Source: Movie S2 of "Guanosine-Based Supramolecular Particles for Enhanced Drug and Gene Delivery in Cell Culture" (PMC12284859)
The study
The authors make particles called supramolecular hacky sacks (SHS) from guanosine derivatives, load them with dye, the anticancer drug doxorubicin (DOX) or plasmid DNA, and test how cultured human cells respond to them.

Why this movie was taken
It is the live-cell recording with stained nuclei as a reference. Human SH-SY5Y neuroblastoma cells are incubated with DOX@SHS1, particles of derivative 1 (27.5 µM SHS1) preloaded with 100 equivalents of DOX, with 11 mM KI. Confocal imaging: red (561 nm excitation, long-pass 575 nm) is DOX@SHS1; both DOX and SHS1 itself can fluoresce here. Blue (405 nm excitation) is Hoechst, marking nuclei. The grey background appears to be transmitted light. One panel; a wide view at the start (bar 50 µm) and a closer view at the end (bar 20 µm); whether the close view is from the same field is not stated. A clock in minutes is printed, 0.00 in the first frame and 119.00 in the last; it may restart between views.

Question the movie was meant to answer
How do the cells and the particles behave relative to each other over time, and does the position of the red signal relative to the cells and their nuclei change?

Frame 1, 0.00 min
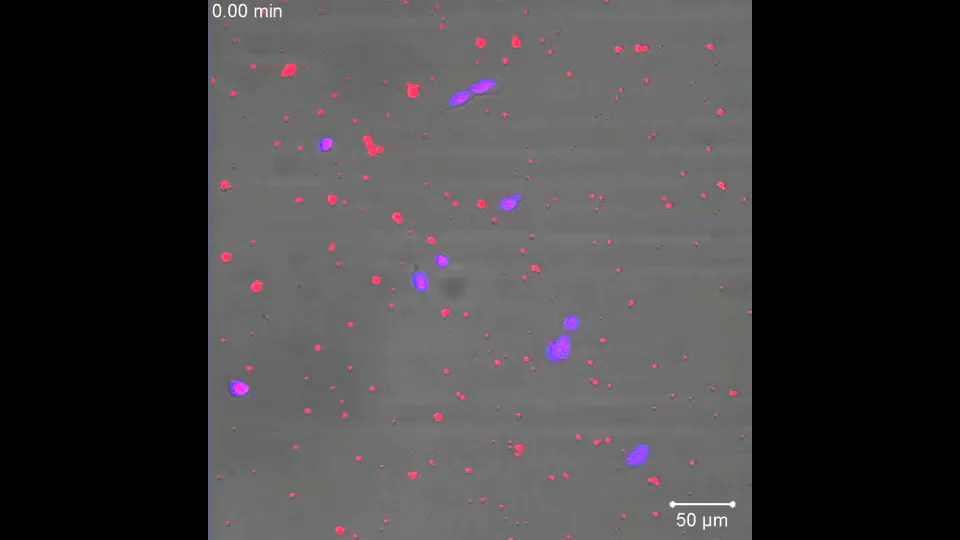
SH-SY5Y neuroblastoma cells sit sparsely among supramolecular hacky sacks, micrometre-scale particles that serve here as a doxorubicin depot. In related guanosine derivatives, potassium stabilises stacked G-quartets, and these assemblies then gather into globules, which is probably why KI is present. Doxorubicin is itself fluorescent. As a free drug it can cross membranes and intercalate into DNA, where it poisons topoisomerase II, so the nucleus is its natural sink. The recording can therefore test whether particles meet, stick to or enter cells, and whether drug reaches nuclei with the particles or after leaving them.

At clock zero, most particles are still separate from the roughly ten cells. They range from a few micrometres to larger clumps, suggesting that some have adhered or fused. The Hoechst-stained nuclei are compact ovals, some paired, and a few cells show short, thin processes. The DOX/SHS1 channel already overlaps the nuclei, most strongly in the centres of several, although no particles are evident there. Probably some free doxorubicin entered before recording began, but Hoechst bleed-through could contribute, and free SHS1 cannot be excluded by colour alone. Nuclear signal is thus the starting condition, so only a later change in it, or in particle position, would report further delivery.

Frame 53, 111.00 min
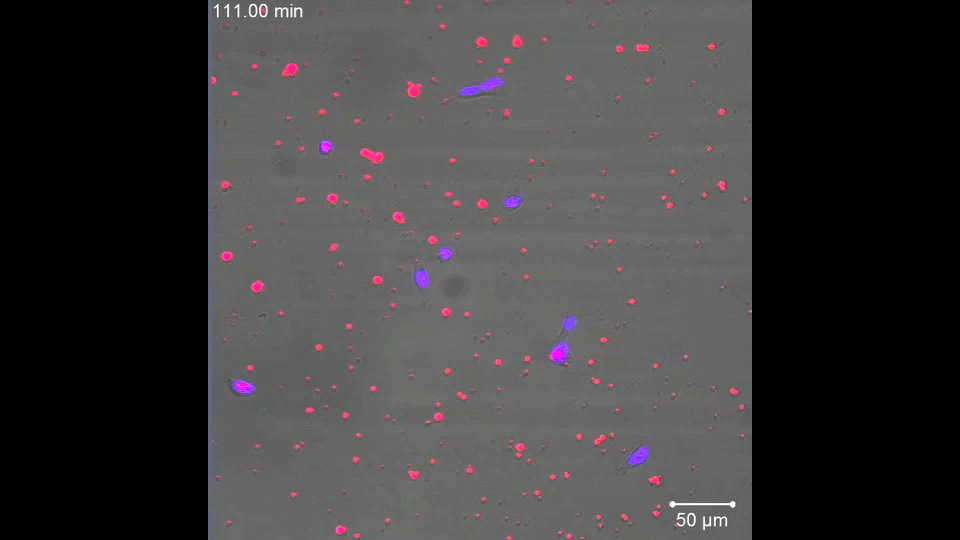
One SH-SY5Y cell, the larger of the lower-right pair, builds up a local DOX/SHS1 load in steps. A small bright patch sits at its nuclear margin by 11 min, and a second is present by 57 min. A two-particle cluster still about 45 µm away at 48 min closes in, lies beside the cell at 73 min and becomes a large patch over the nucleus from about 77 min, persisting at 111 min. The cell probably captures particles by surface adhesion, perhaps followed by engulfment. A projected view cannot tell a particle on top of the cell from one inside it, and overlap with Hoechst does not prove nuclear entry.

Most larger particles keep their positions, so they seem settled on the substrate and stable, while many of the smallest come and go. An elongated clump rearranges within 18 min, probably by particles shifting or partly merging. Cells extend or reposition thin processes but travel little, limiting encounters.

Nuclear DOX/SHS1 signal does not rise generally. It falls in most nuclei, although two compact cells keep theirs. Bleaching, focus change, drug efflux or DNA quenching of doxorubicin could explain this, so dimming alone does not show drug loss. No cell visibly blebs or fragments.

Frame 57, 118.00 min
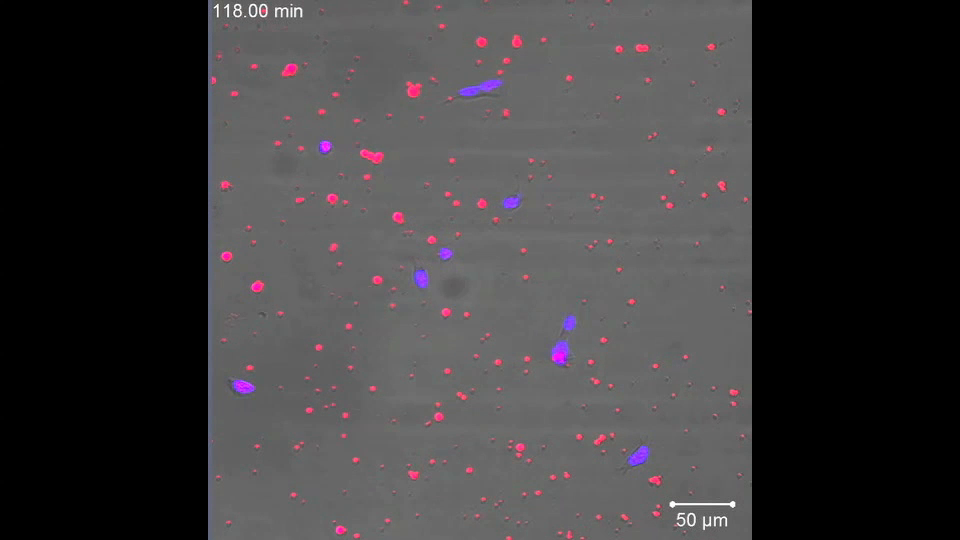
The cell in the lower-right pair keeps its captured DOX/SHS1 load. Over these seven minutes the bright patch stays with the cell and becomes somewhat more compact toward the lower end of its nucleus, while the rest of the nucleus remains mainly Hoechst-labelled. The load therefore still looks like a local deposit, probably a particle or cluster held on the cell surface or in a compartment close to the nucleus. Doxorubicin released in quantity would be expected to spread through the chromatin, but no such spread is visible. The slight repositioning could come from the cell reshaping beneath or around the particle, so it does not establish uptake.

Its attached neighbour gains no comparable signal, and no other cell clearly captures a large particle. The remaining particles and cells hold their positions, so close association stays rare after nearly two hours, probably because settled particles and slow-moving cells seldom meet.

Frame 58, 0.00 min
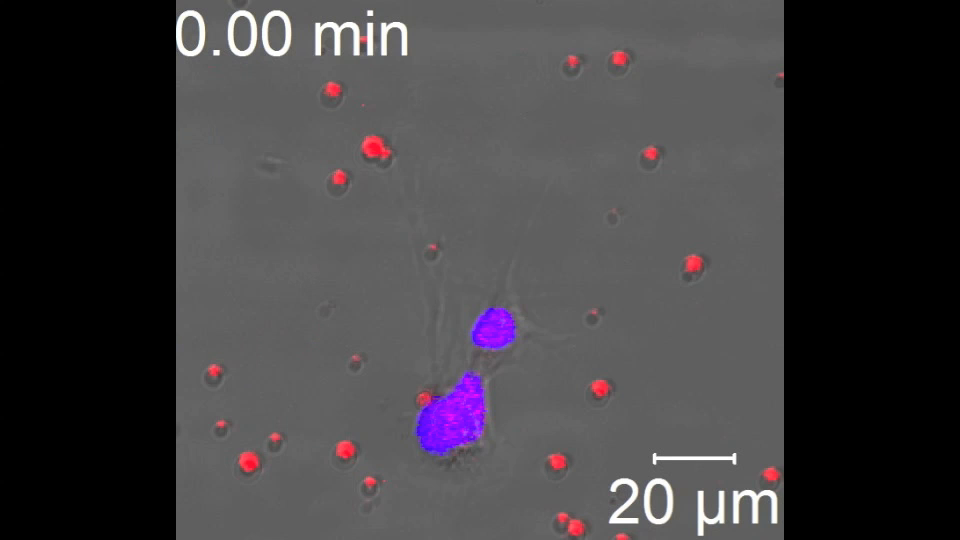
The clock has restarted, so this is the starting state again, not drug loss from the cell that captured a load. The close view is an enlargement of the same pair: the cells and the surrounding settled particles all match the first wide image.

The larger cell begins without its big DOX/SHS1 deposit, but a particle of roughly 4 µm already touches its margin and is the likely source of the first small patch. Both nuclei carry only weak, speckled DOX/SHS1 signal, supporting the deposit as a later, local arrival.

The cells also reach farther than the wide view suggested. Fine processes extend tens of micrometres, some toward a larger particle with a smaller one attached. That cluster has no clear counterpart at the matching place at 118 min, and it is the one that closed in on this cell in the wide view, possibly drawn in along a process, though that remains a guess. The fluorescence sits off-centre on particles in one consistent direction, probably a channel or focal offset rather than uneven drug loading.

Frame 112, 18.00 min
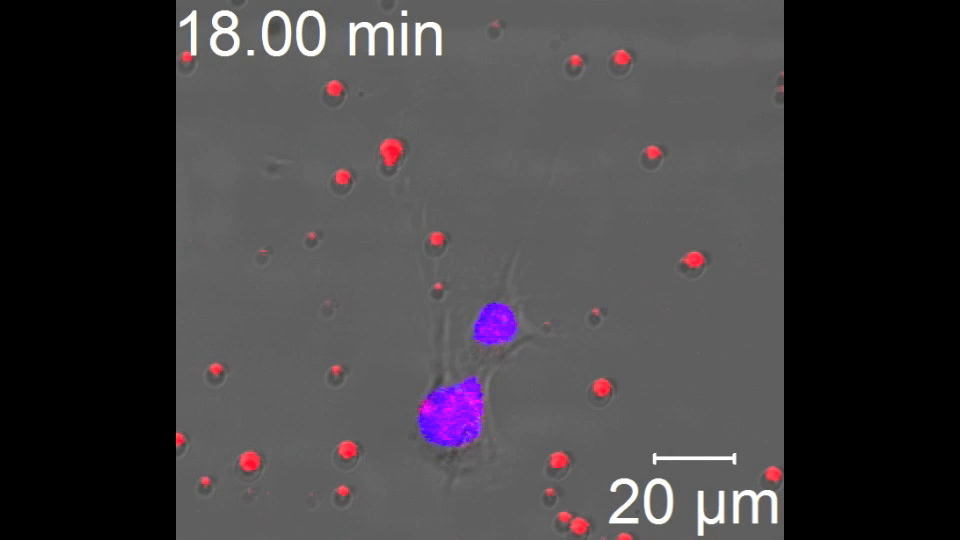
The larger SH-SY5Y cell is probably gathering particles along its processes. The particle touching its margin shifts over the nuclear edge within about 6 min and loses its separate outline, leaving a small DOX/SHS1 patch that is faint by 18 min. Engulfment fits, but so does a particle moving above or below the nucleus and out of focus.

A small particle on a long process stays put until 12 min, then travels about 9 µm toward the cell body by 18 min. Over the same period, the two-particle cluster, which the faint far end of this process almost reaches, shifts and rotates so that its smaller particle points toward the cell. This directed movement supports my drawing-in guess; retrograde actin flow coupled to surface adhesion, or process retraction, could drive it. A second, larger particle lies on the process from 18 min. It appears out of focus nearby a minute earlier, so it probably settled from the medium.

Neither nucleus shows a sustained rise in DOX/SHS1 signal, so particle contact has not yet produced detectable nuclear delivery.

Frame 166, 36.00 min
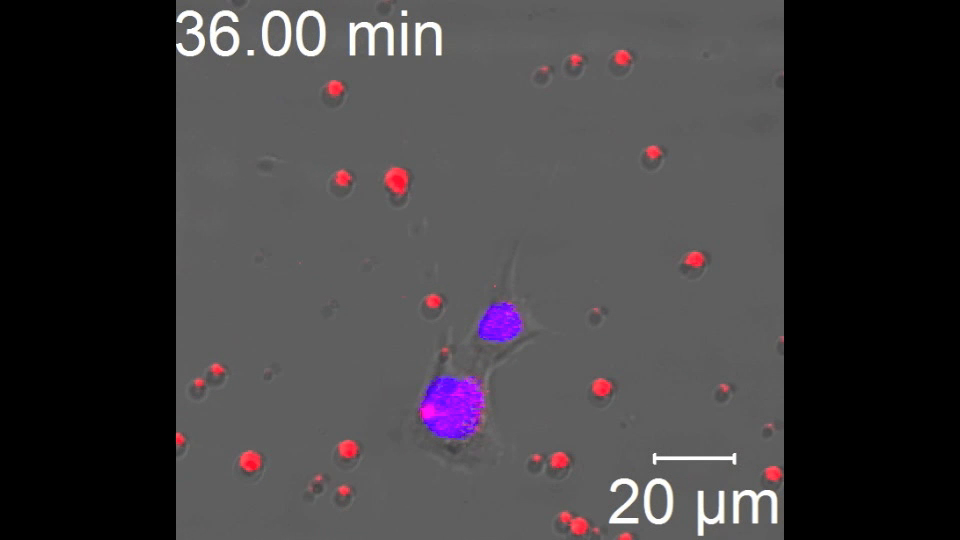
The larger SH-SY5Y cell is hauling in particles along a process that is itself shortening. The small particle and the larger one behind it each move about 15 µm toward the cell body, and the two-particle cluster follows by about 7 µm, while a free particle of similar size beside the cluster stays put. This argues against bulk flow, although the free particle may be stuck to the substrate. All three speed up after about 27 min, the small particle from roughly 0.4 to 1.4 µm/min.

The paired edges of the process shrink to a stub near the cell, but a beaded thread seems to persist farther out. Two faint swellings lie in line between the larger particle and the cluster and move inward too, the outer one by about 10 µm. Speed falls with distance from the cell, so the line stretches as it comes in, as expected for an elastic process pulled from its base. Actomyosin-driven retraction therefore looks likelier than surface flow alone.

The patch I called faint at 18 min recovers by 24 min and persists at the nuclear margin, so the first particle was probably retained and only out of focus. DOX/SHS1 signal still does not spread through either nucleus.

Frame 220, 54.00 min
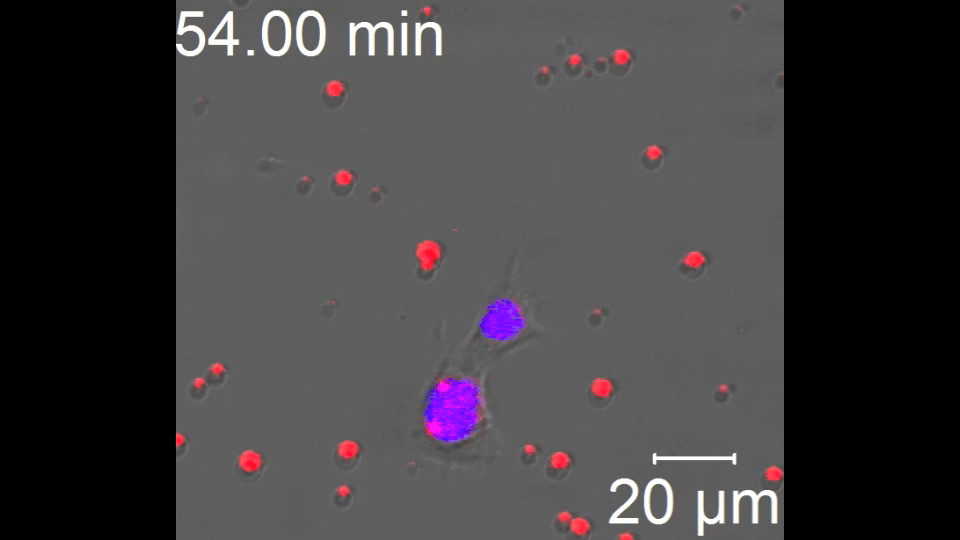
The larger SH-SY5Y cell completes another capture while the two-particle cluster follows. The larger bead travels at about 1.5 µm/min until 45 min, slows at the cell body, and by 54 min overlaps the nuclear edge as a compact DOX/SHS1 patch. The small particle ahead of it loses its outline near the nucleus by 42 min, so its fate is unclear. The first deposit persists and shifts along the nuclear margin.

The cluster accelerates from about 0.5 to 1.4 µm/min, covering nearly 20 µm while its free neighbour stays put. The swelling ahead of it moves in by about 25 µm along the same line, so a thin process still seems to connect the cluster to the cell, stretching as it is reeled in. In HeLa cells, retrograde actin flow carries surface-bound virus along such protrusions at about 2 µm/min and needs myosin II (PMC2518865), so this pace fits flow as well as retraction. At this pace the cluster would reach the nucleus near 76 min, matching the late deposit in the wide view.

Contact alone is not enough for capture: another small particle lies against the opposite nuclear margin at 47–48 min but drifts off by 49 min. Both deposits stay local, with no general nuclear rise, and overlap still does not prove internalisation.

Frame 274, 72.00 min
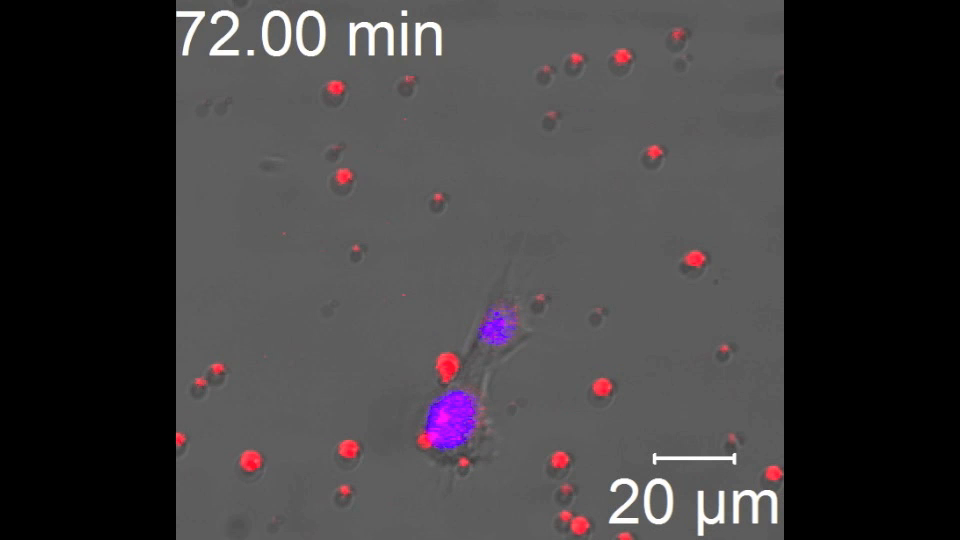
The larger SH-SY5Y cell reels the two-particle cluster to its margin. The cluster covers about 28 µm at a fairly steady 1.5 µm/min, bending toward the cell after 63 min, and by 72 min its smaller particle nearly reaches the nuclear edge. A faint process points toward it at the start, and the free particle it left behind has not moved, so pulling through a thin process still fits best.

The deposits already captured move independently of the nucleus. One slides some 5–7 µm from the upper nuclear edge to over its middle, while the other shifts partly beyond the lower edge. This mobility favours particles on the surface or in cytoplasmic compartments rather than DNA-bound doxorubicin.

Small particles drift widely while large ones stay settled. One small particle lodges at the cell's lower margin from 66 min, without a visible process pulling it. The neighbour's Hoechst signal becomes patchy and smaller, probably through focus or reshaping, without a clear DOX/SHS1 gain.

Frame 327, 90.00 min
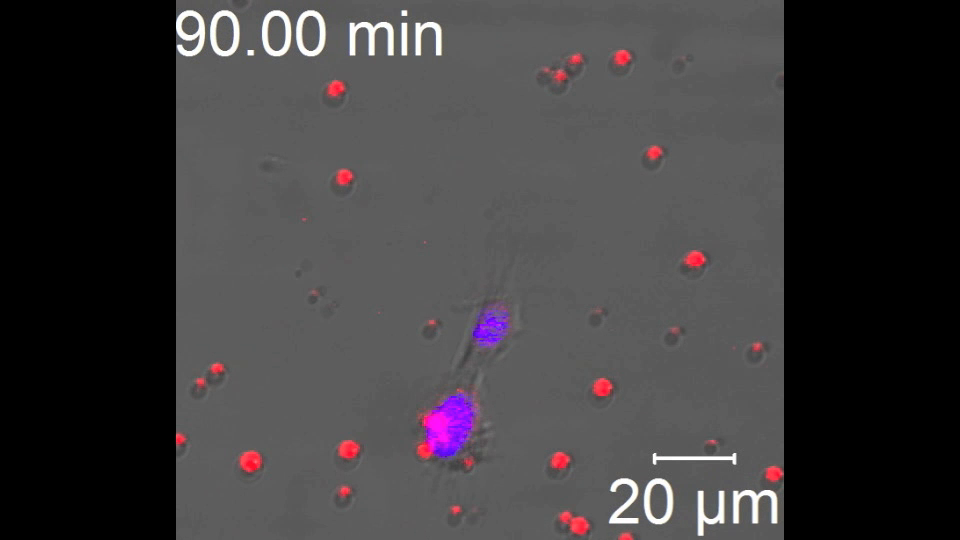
The larger SH-SY5Y cell finishes drawing in the two-particle cluster, then keeps it beside or over its nucleus. The cluster reaches the nuclear edge by 75 min, almost exactly when its pace predicted, and keeps moving at roughly 1.7–2 µm/min until about 76–77 min. It then slows to roughly 0.4 µm/min and drifts down the nuclear flank. This change of pace probably marks a handover from process pulling to slower movement over or within the cell body.

By 90 min, the cluster and the earlier mid-nuclear deposit can no longer be told apart. The late deposit I saw in the wide view is thus probably composite, not one particle. It extends beyond the Hoechst edge, so at least part lies outside the nucleus, on the surface or in the cytoplasm. Neither nucleus shows lasting drug spread.

A small particle lies close against the neighbour's flank at 74–75 min, then moves away and, from about 77 min, one rests about 15 µm from that nucleus without being drawn in. Even a close approach therefore need not lead to capture, although the two may have been at different heights. The neighbour's Hoechst signal recovers and fades again, favouring focus over nuclear shrinkage.

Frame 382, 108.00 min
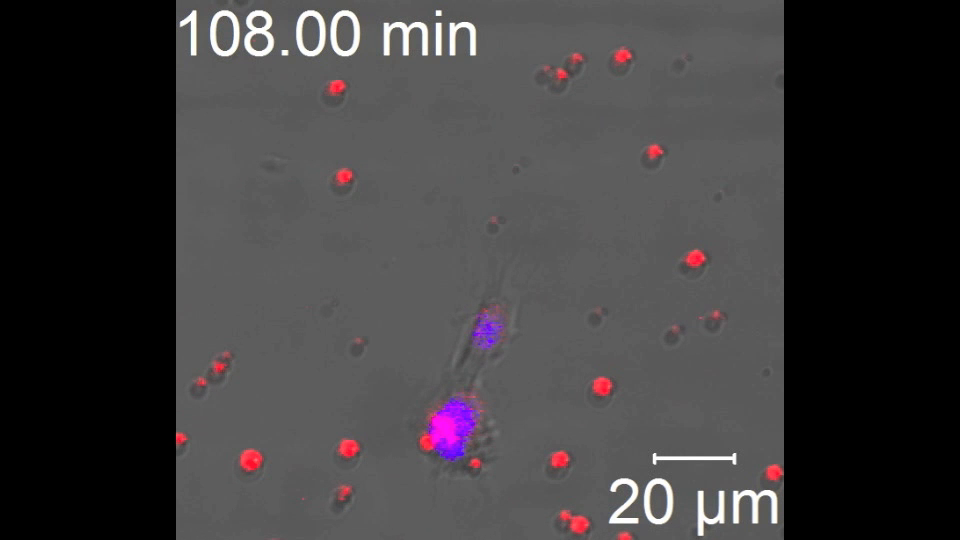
The larger SH-SY5Y cell has moved from collecting particles to holding and rearranging them. Its main DOX/SHS1 deposit shifts about 2 µm inward between roughly 94 and 102 min, so it no longer clearly protrudes past the Hoechst edge, then moves little. A neighbouring particle remains on the nuclear margin, and another at the lower cell margin shifts slightly outward. Slow rearrangement of the cortex or cytoplasm probably carries them; overlap with Hoechst alone cannot show entry into the nucleus. No general drug spread appears, and the neighbour's Hoechst signal dims again without matching DOX/SHS1 gain.

The small particle resting near the neighbour starts to move at about 96–97 min and is gone from that spot by 99 min, so it was not firmly attached. Particles can also stick to each other: a small one joins a settled pair at about 104 min and is still there at 108 min, whereas another only touches a settled single particle at 103 min and has moved off a minute later. The joined particles keep partly separate outlines, favouring adhesion over fusion and showing how clusters can form without cells.

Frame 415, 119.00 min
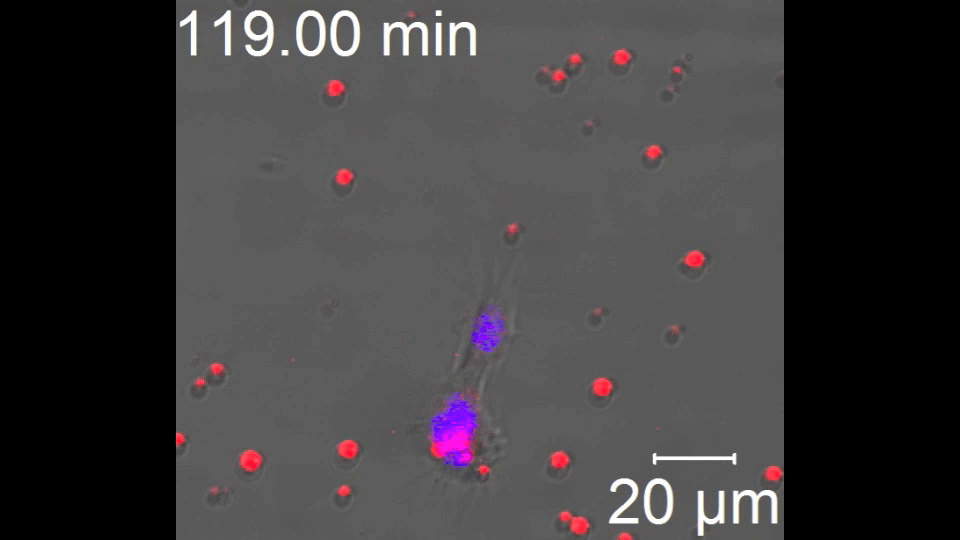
The larger SH-SY5Y cell keeps its captured load and moves it within the cell outline. The main DOX/SHS1 deposit shifts nearly 4 µm toward the lower end of the nucleus and shows separate lobes by 117–119 min, supporting a composite of particles. The margin particle moves inward while the lower one moves about 2–3 µm outward, so cortical flow or cytoplasmic rearrangement probably acts locally. This is the compaction already seen in the wide view.

The small particle that had joined the settled pair leaves between 109 and 110 min, so that contact lasted only about 5 min. A chain of three particles, complete by about 81 min, still holds, so adhesion between particles can be brief or lasting. Another small particle crosses toward the neighbour's process tips at about 6 µm/min, much faster than the hauled particles, and passes settled ones without staying. Brownian motion or convection could carry it; capture is not visible.

By 119 min, neither nucleus shows sustained, diffuse DOX gain, and neither cell blebs. The movie supports particle collection and perinuclear retention, but proves neither uptake nor nuclear delivery.

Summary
SH-SY5Y cells can collect micrometre-scale DOX@SHS1 particles by drawing them in along thin processes. At 0 min most particles lie free, and several nuclei already carry DOX/SHS1 signal. In the close view, an enlargement of the wide view's lower-right pair, one particle touches the larger cell from the start and overlaps its nuclear edge within about 6 min. A small particle then travels inward from 12–18 min, and a larger bead reaches the nuclear edge by 54 min. A two-particle cluster follows at about 1.5–2 µm/min at its fastest, arriving near 75 min, while its free neighbour stays put. Faint swellings in line with the cluster move inward with it, and the line stretches, so retraction or retrograde actin flow in a process probably pulls them. The cluster slows after about 77 min, and the composite deposit is rearranged beside or over the nucleus until 119 min. The attached neighbour captures no clear load. Neither nucleus of the pair shows a sustained, diffuse DOX/SHS1 rise, and neither cell visibly blebs.

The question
The movie answers it partly. It clearly shows one cell gathering particles: the cluster stands apart at 0 min, has moved inward by 36 min, and contributes to a bright perinuclear deposit by 90 min that remains at 119 min. DOX/SHS1 signal therefore moves from outside this cell to positions overlapping its nucleus. Most large particles stay settled, small ones drift, and some lie against a cell for a minute or two and leave, so lasting capture is rare here. The authors' figure legend describes selected particles as internalised by endocytosis. In this movie, internalisation and nuclear entry remain unproven, because particles above, below or inside the cell can overlap Hoechst. DOX and SHS1 share a channel, and the initial nuclear signal, which falls in most cells, may include free drug or bleed-through.

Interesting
1. The larger cell hauls particles over tens of micrometres while nearby free ones stay put. Its processes may work as capture lines, as HeLa protrusions do for surface-bound virus at about 2 µm/min (PMC2518865). I am fairly confident of directed transport, less so of the mechanism. Membrane and F-actin imaging, with myosin II or actin inhibitors and inert beads, would separate retraction from surface flow and test particle specificity.

2. The captured load slows near the nucleus and stays local. It may be held at the surface or in an endosome, with little drug released. Confidence in retention is high, in location low. Z-stacks with membrane and lysosome markers, an extracellular quencher and DOX lifetime imaging would distinguish these.

3. The Hoechst-labelled area shrinks by roughly 40% in both paired nuclei of the close view, although only one cell holds a large load. In the wide view, several nuclei without captured particles also lose a fifth to a third of theirs, so the change does not follow the load. Focus, bleaching or reshaping is likelier than particle-borne drug, but early drug stress is possible. Confidence is low. Nuclear volumes from z-stacks, drug-free SHS1 controls and a DNA-damage marker such as γH2AX would test this.

